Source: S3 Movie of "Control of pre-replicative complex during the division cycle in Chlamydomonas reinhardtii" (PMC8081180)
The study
The authors use temperature-sensitive mutants and fluorescently tagged replication proteins to study DNA replication control in the single-celled green alga Chlamydomonas, which grows through a long G1 and then divides several times in quick succession (multiple fission).

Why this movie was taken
It is one of a set following MCM4, a subunit of the MCM replicative helicase, in live wild-type and cell cycle mutant cells. The caption says "cdk1-1"; the text indicates cdkb1-1, a mutant in the plant-specific kinase CDKB1. Cells were arrested in G1 by nitrogen deprivation, moved to agarose pads and filmed at 33°C with a 63X objective. Lower left: transmitted-light view. Lower right: MCM4-Venus (green) and, most likely, chloroplast autofluorescence (red). Above: a plot against hours after plating (the quantity of its red trace is not labelled) and an empty axis box. Frames are 3 min apart; the printed clock runs from 04:12 to 19:57 (h:min). The length of the white scale bar is not stated.

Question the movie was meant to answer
In a cdkb1-1 cell, when is MCM4-Venus signal visible, where in the cell is it, and does its distribution change over time?

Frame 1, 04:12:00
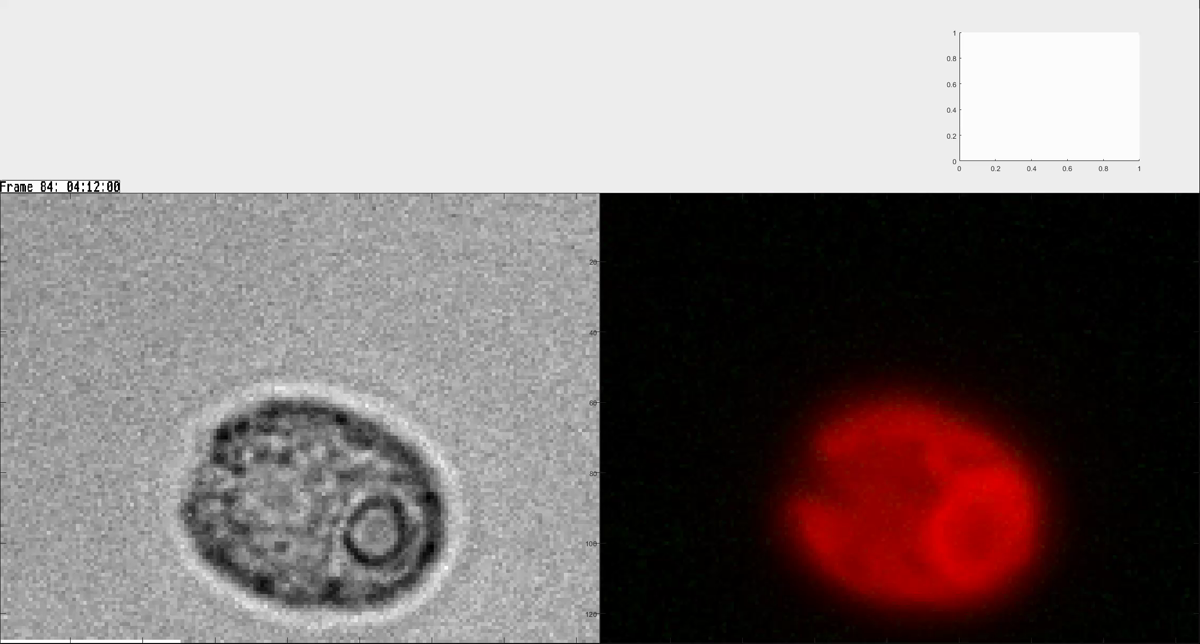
This is a single Chlamydomonas cell, organised around a cup-shaped chloroplast whose autofluorescence outlines it here. The cup opens toward the presumed apical end, and at its base sits the pyrenoid, the carbon-fixing body, ringed by its starch sheath. The nucleus normally lies in the cup's cavity, probably in the paler central area where chlorophyll signal is weak.

Such cells grow through a long G1, then alternate S phase and mitosis rapidly within the mother wall. Before each S phase, ORC, CDC6 and CDT1 load MCM helicase onto origins; loading must be kept apart from firing so DNA is copied once per cycle. In earlier work, CDKB1 was needed for mitotic progression and for repeated rounds of replication, so 33°C, presumably restrictive for cdkb1-1, tests what MCM4 does when this kinase is lost.

About four hours after plating, the cell looks like a G1 cell recovering from nitrogen starvation: one undivided body, one chloroplast, one pyrenoid and no cleavage furrow. MCM4-Venus forms no nuclear spot; the faint specks also occur outside the cell, so they are noise. MCM4 is probably not yet expressed at detectable levels, although a weak or diffuse pool could be hidden beneath the chloroplast signal.

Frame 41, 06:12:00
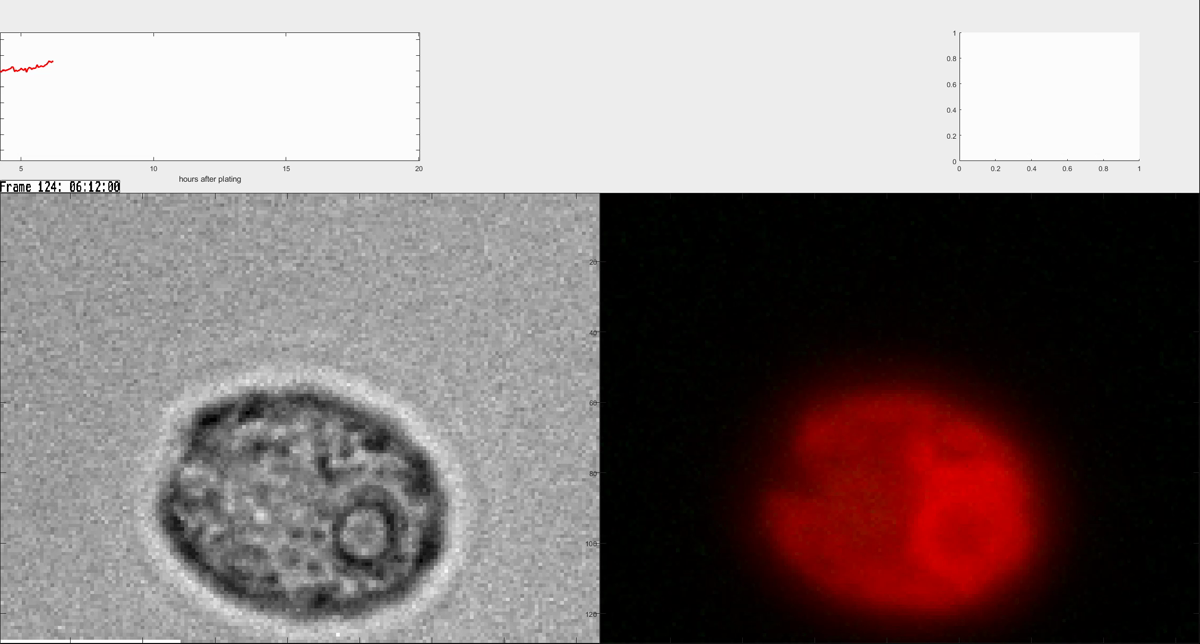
The cell is still in G1 and is growing, as it must before committing to division. Over two hours its body becomes roughly 7% longer and equally wider, about 15% larger in outline area, while it keeps one chloroplast, one pyrenoid and no furrow. Photosynthesis and restored nitrogen probably fuel this rebuilding. Growth continues at 33°C, consistent with CDKB1 acting later, in the division cycle, rather than in cell growth. The unlabelled trace creeps upward in step with the summed chloroplast autofluorescence, so it probably reports the chloroplast rather than MCM4.

The gap in the chloroplast at the end opposite the pyrenoid supports the apical assignment. A small bright spot there comes and goes; it could be a contractile vacuole, though these cycle too fast for 3-min sampling to resolve.

MCM4-Venus is beginning to collect in the central cavity. A haze rises above background there from about 05:10 and by 06:12 forms a weak, rounded patch where the nucleus is expected, while signal over the rest of the chloroplast stays at background. MCM4 synthesis therefore probably starts in growing G1 cells, at a level easily missed by eye, with no visible sign of mitosis.

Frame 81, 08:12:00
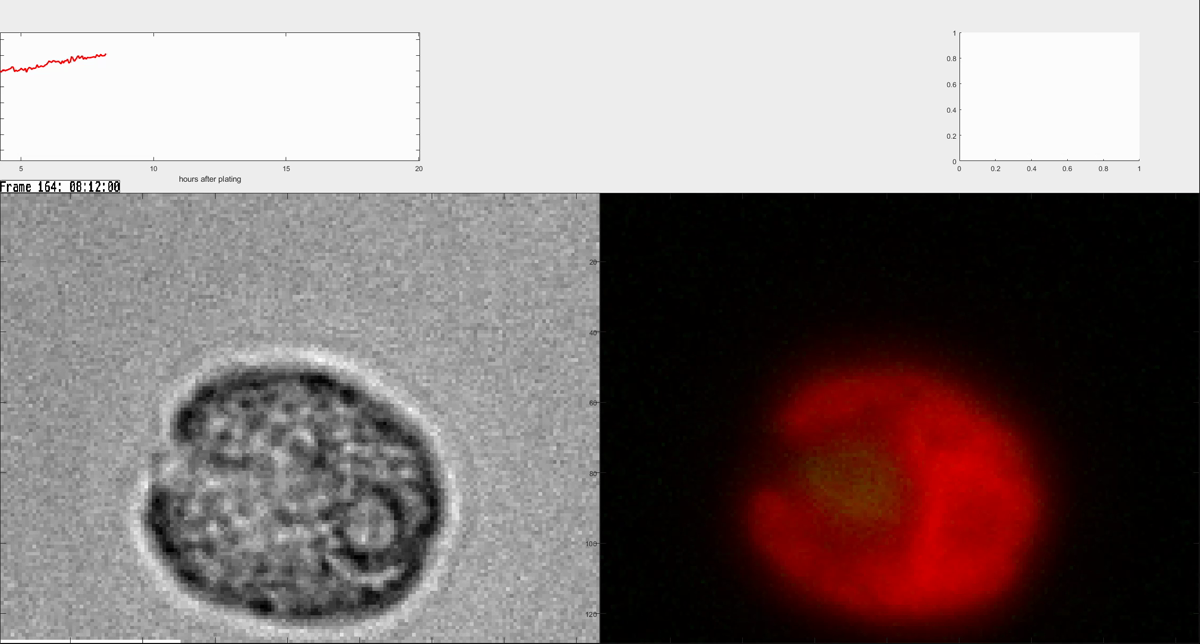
The cell is now accumulating MCM4 in what is very probably its nucleus. The weak patch of 06:12 brightens steadily, about fourfold by 08:12: it is well bounded when the signal is brightened by 06:42, plain by about 07:12, and a distinct single patch by 08:12. It fills the chloroplast cup's cavity, between the apical opening and the pyrenoid, where the nucleus is expected. The pyrenoid stayed sharp during most of this rise, so a focus change is an unlikely cause.

In other work, Chlamydomonas switches on replication and division genes together in late G1, and the mitotic gene cluster is induced almost normally without CDKB1 function (PMC9448001). New synthesis with nuclear import is therefore probable, and its appearance in cdkb1-1 suggests that it does not need full CDKB1 activity. Nuclear MCM4 does not show that helicase is loaded or that DNA is replicating.

The cell keeps growing at much the same pace, adding a little over a tenth to its outline area, mainly by widening, and remains undivided. Its apical indentation has become deeper. This could be an early cleavage notch, which starts at that end, or simply the cup opening seen more clearly.

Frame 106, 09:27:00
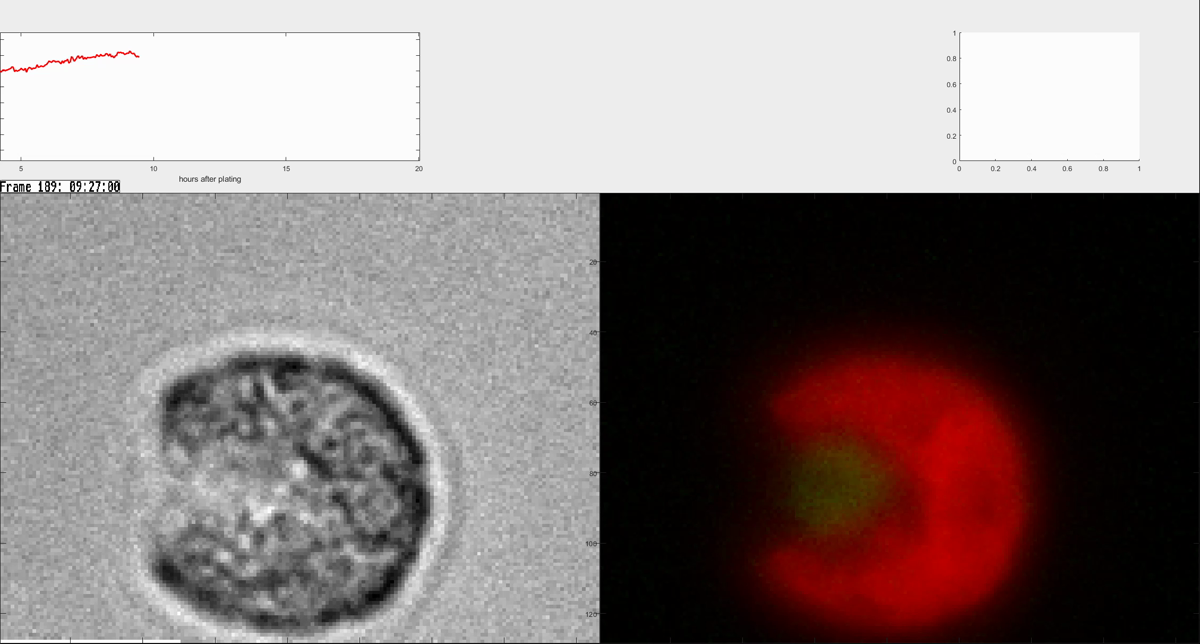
The cell is concentrating more MCM4 in one nucleus while reorganising, perhaps in preparation for division. By 09:27 MCM4-Venus forms a brighter, rounder and better-bounded patch, still single, so nuclear division is not evident. Continued synthesis and import probably explain most of the increase, although thinner overlying chloroplast could also make the nucleus easier to see.

The cell stops elongating and becomes rounder, and the chloroplast cup opens widely at the apical end. MCM4 now lies nearer that opening, and the pyrenoid comes to lie almost directly opposite it, becoming blurred at the end. Chlamydomonas nuclei are known to move toward the apical cortex before mitosis, and cells can turn within their wall before dividing; either could account for this, as could simple tilting. The slight late dip in the trace goes with a dip in summed chloroplast autofluorescence, as tilting or a change of focus would produce.

The apical indentation is broad between 09:09 and 09:27 and does not yet cut inward, so it cannot be told apart from an open chloroplast cup.

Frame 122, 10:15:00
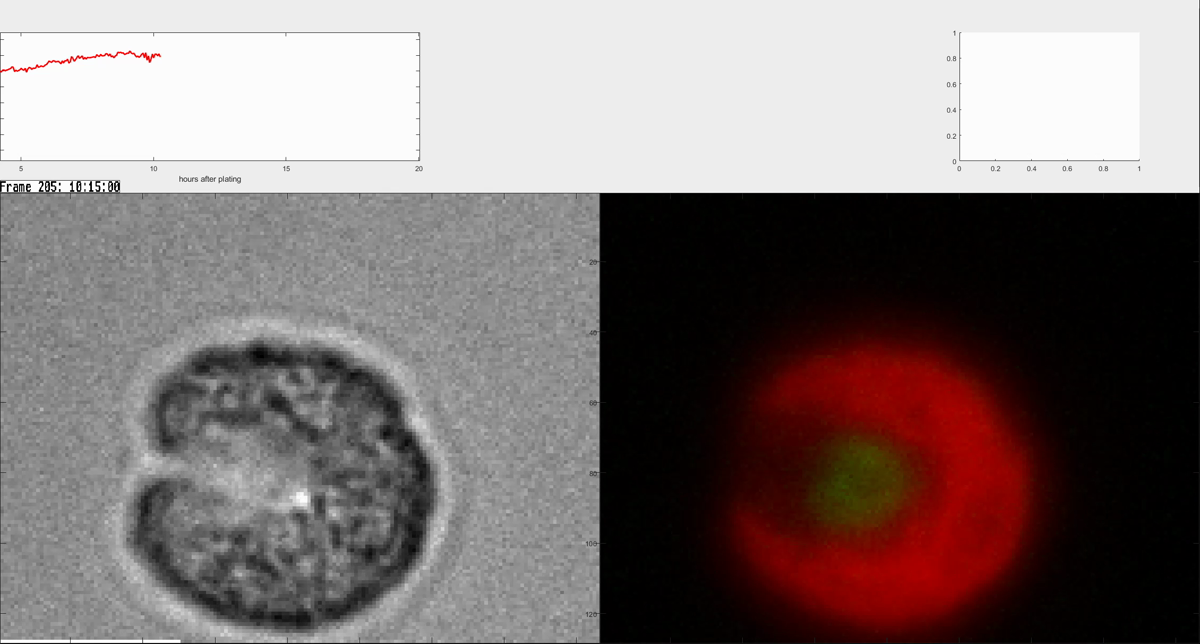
The cell surface folds inward at the apical end, probably as an incipient cleavage furrow, while the nucleus stays undivided. By 09:36 the broad opening has narrowed to a notch between two rounded lobes. Chlamydomonas cleavage normally starts at this end, but this notch does not advance steadily: it is still short and one-sided at 10:15, and the pale band beyond it may be only the chloroplast cavity. A shallow dent also comes and goes on the basal flank, at about 09:45 and 09:57. If the notch is a furrow, the cell can start shaping one at 33°C without completing the cut; in other work, cells lacking the CDKB1 partner CYCB1 form an aberrant partial furrow (PMC9448001), but it is too early to call a stall here.

MCM4-Venus remains in one compact, rounded patch, slightly clearer than before, with no visible splitting or dispersal that might signal mitosis. The nucleus now sits deeper in the cup, so sustained movement toward the apical cortex looks less likely; cell tilting, also suggested by the pyrenoid fading from view, could explain the shift.

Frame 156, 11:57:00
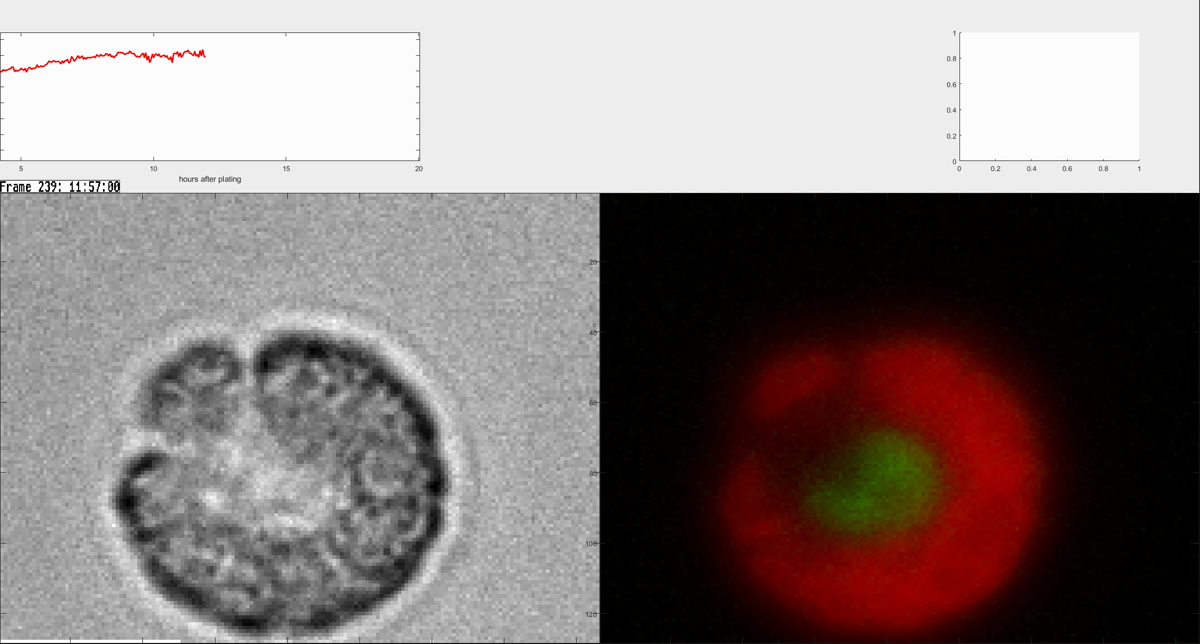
The cell now attempts cleavage at a second site without having divided its nucleus. The apical notch persists for the whole interval but does not cut through, a dent on the basal flank flickers in and out around 11:09, and between 11:39 and 11:57 a second apical notch appears, marking off a small lobe. A gap in chloroplast autofluorescence there suggests a real infolding, not just a change of view. This strengthens the reading of the first notch as a stalled furrow. In other work, cells lacking CYCB1, the cyclin that activates CDKB1, form an aberrant partial furrow, whereas cells blocked later, without the anaphase-promoting complex, form none (PMC9448001). Furrow initiation here probably continues without the nuclear division that CDKB1 supports.

The nucleus holds more MCM4-Venus, brightening most clearly after about 11:24, and the patch enlarges and becomes kidney-shaped, its hollow facing the new lobe. Furrow-associated microtubules may be deforming it; tilting is an alternative. A failed nuclear division is less likely, since spindle formation is itself defective in cdkb1-1 (PMC9448001). The patch remains connected, with no dispersal at any sampled moment. In the companion wild-type movie, at the same 3-min sampling, nuclear MCM4 visibly dims and spreads as each nucleus divides. Its retention here fits a nucleus that has not completed mitosis, but does not show whether DNA is being copied.

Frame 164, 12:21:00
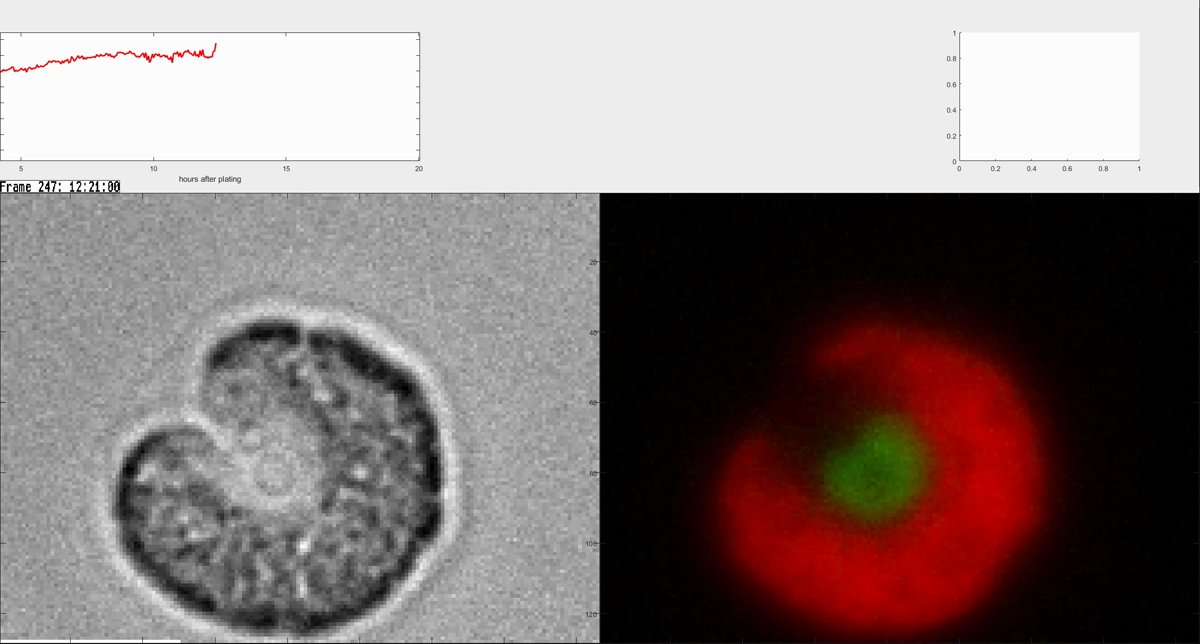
The cell now remodels its surface around a nucleus that remains single. Both notches persist through about 12:12; then, within a few minutes, one opens into a broad cleft beside rounded lobes while the other shrinks to a shallow slit, so the small lobe looks more continuous with the main body. Furrows here are probably unstable, advancing and retreating without completing a cut, perhaps because cortical and microtubule activity continues without mitosis. A turn of the cell within its wall could explain part of this, since both notches also shift around the periphery.

The nucleus loses its kidney shape and is round by about 12:06, making an attempted nuclear division less likely and temporary deformation or a changed view more so. MCM4-Venus stays nuclear throughout, with a dimmer centre by 12:21 that coincides with a ring in transmitted light, probably a nucleolus that excludes MCM4. A visible nucleolus would fit an interphase-like nucleus. The trace jumps together with summed chloroplast autofluorescence and without cell enlargement, which again fits a partial turn that brings more chloroplast into view.

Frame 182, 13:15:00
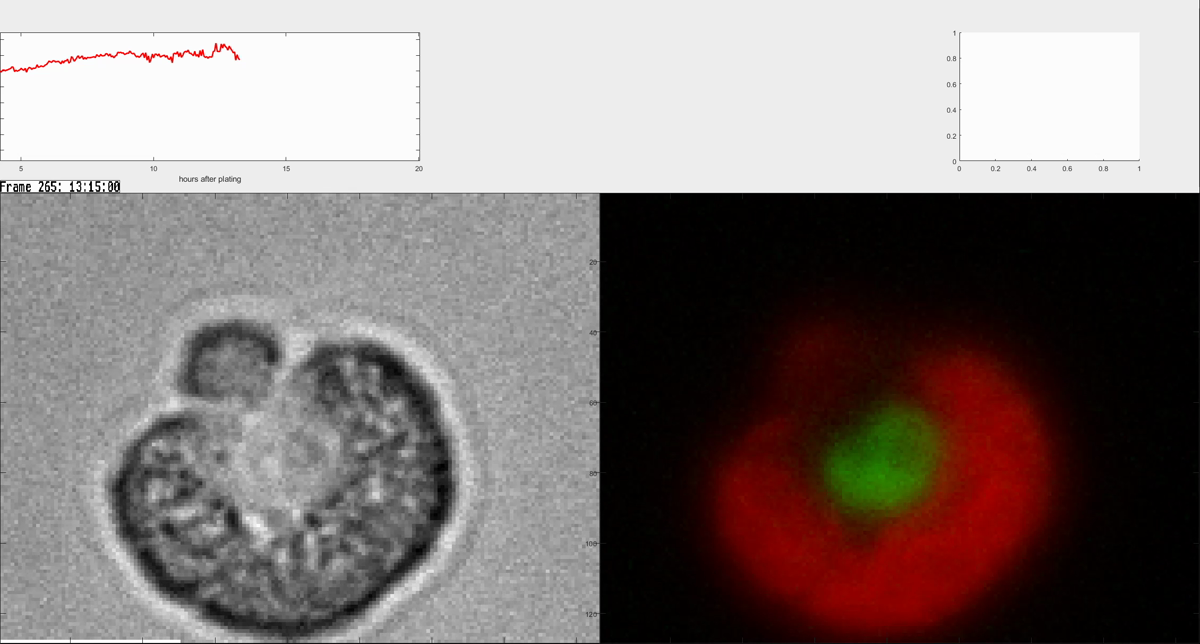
The cell now pinches a small lobe outward at its apical end while keeping its only visible nucleus in the main body. Little changes until about 12:57; by 13:06 clefts on both sides delimit the lobe, and by 13:15 it has rounded into a bud. Pale cytoplasm still meets its base, so it is not shown to be cut off. A short groove also appears on the basal side at 13:09. The bud shows only faint chloroplast autofluorescence and no MCM4-Venus, so it is probably mostly cytoplasm without a nucleus. Cleavage uncoupled from nuclear division would explain this; simple blebbing is an alternative.

MCM4-Venus remains in one nuclear patch with no sampled loss, which again gives no sign of mitosis, and its total keeps rising. The patch is kidney-shaped again at 13:12, its hollow facing the bud, and by 13:15 it is uneven, dimmer on the side where transmitted light shows a ring, supporting exclusion by a nucleolus. The trace falls as the bud forms, together with summed chloroplast autofluorescence, probably because the chloroplast turns or leaves focus.

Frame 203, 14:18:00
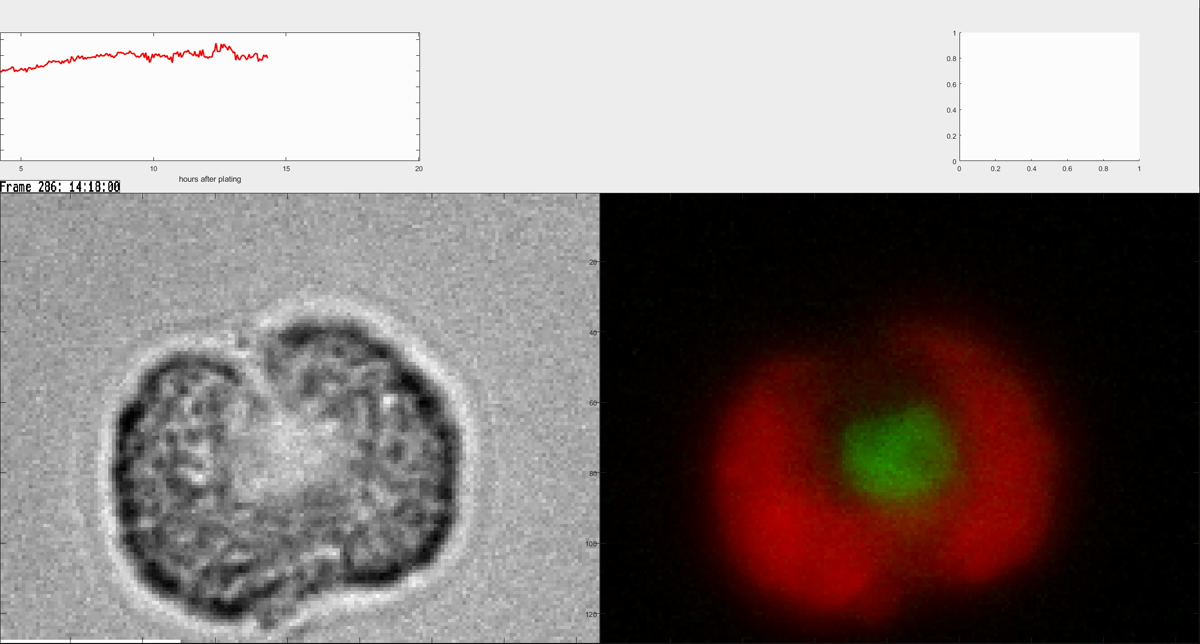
The cell takes its apical bud back and then starts to constrict on the opposite side, still with one visible nucleus. By 13:24 the bud broadens against one neighbouring lobe, and by about 13:48 only one apical notch remains. The bud was therefore probably never cut off, although it could have turned out of view against that lobe. The remaining notch deepens and shallows without dividing the cell, again fitting unstable furrows.

A new indentation appears on the basal flank at 14:15 and by 14:18 lies at the base, facing the apical notch, while chloroplast autofluorescence weakens between two lateral lobes. The cell may be trying a more median cleavage that also constricts the chloroplast. The apical notch shifts around the periphery in the same sense over these frames, so a turn of the cell contributes.

MCM4-Venus stays in one nuclear patch with no sampled loss, though its outline varies. A nucleolus-like ring reappears several times, most clearly at 13:36 and 14:06, supporting an interphase-like nucleus while cleavage activity continues. The trace does not recover as the bud rejoins, because summed chloroplast autofluorescence stays low.

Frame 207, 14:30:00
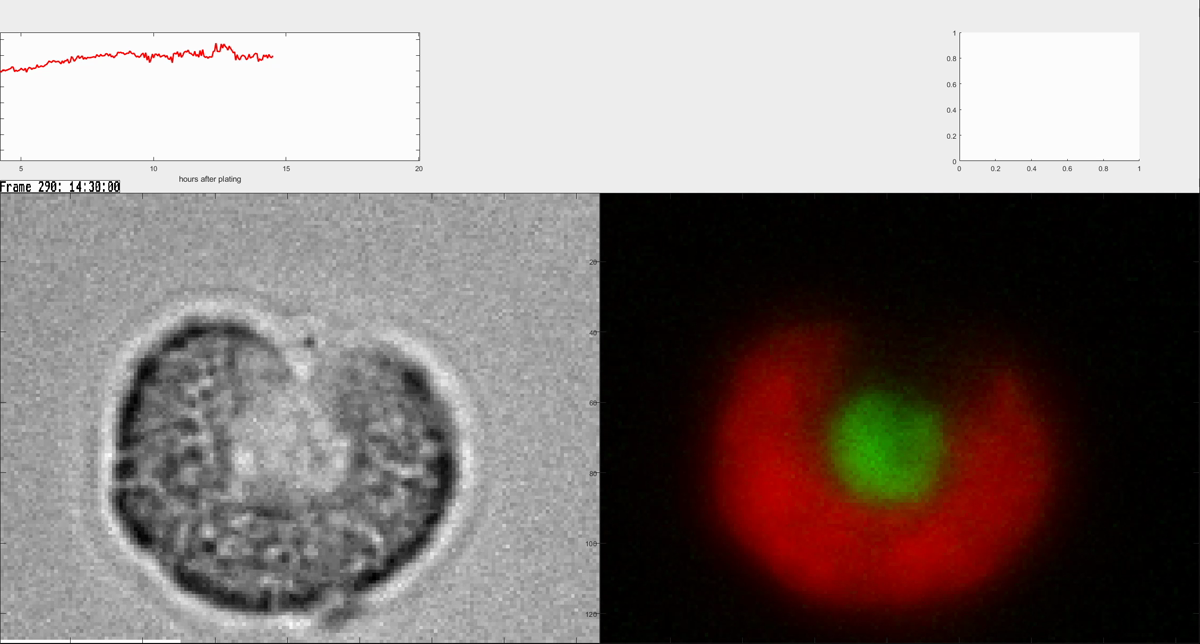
The cell gives up its basal constriction within minutes, with its nucleus still undivided. At 14:21 the basal indentation is a narrow notch opposite the apical one, with a small rounded body at its mouth; by 14:24 it has almost smoothed out, and chloroplast autofluorescence again runs continuously around the base. The median cleavage therefore now looks like a transient attempt at most, or a changed view as the cell turned. The body carries autofluorescence continuous with the basal chloroplast at 14:21, so it is probably a small piece of the cell squeezed out through the notch. The apical cleft persists, deep between two lobes at 14:27 and shallower by 14:30, again without completing a cut.

MCM4-Venus stays in the single nucleus throughout. Its patch is angular while the two notches face each other and rounds up by 14:24 as the basal one relaxes, so cortical or microtubule forces probably deform the nucleus reversibly, although tilting could also contribute. A nucleolus-like ring at 14:27 again fits an interphase-like state, with no sampled sign of mitosis.

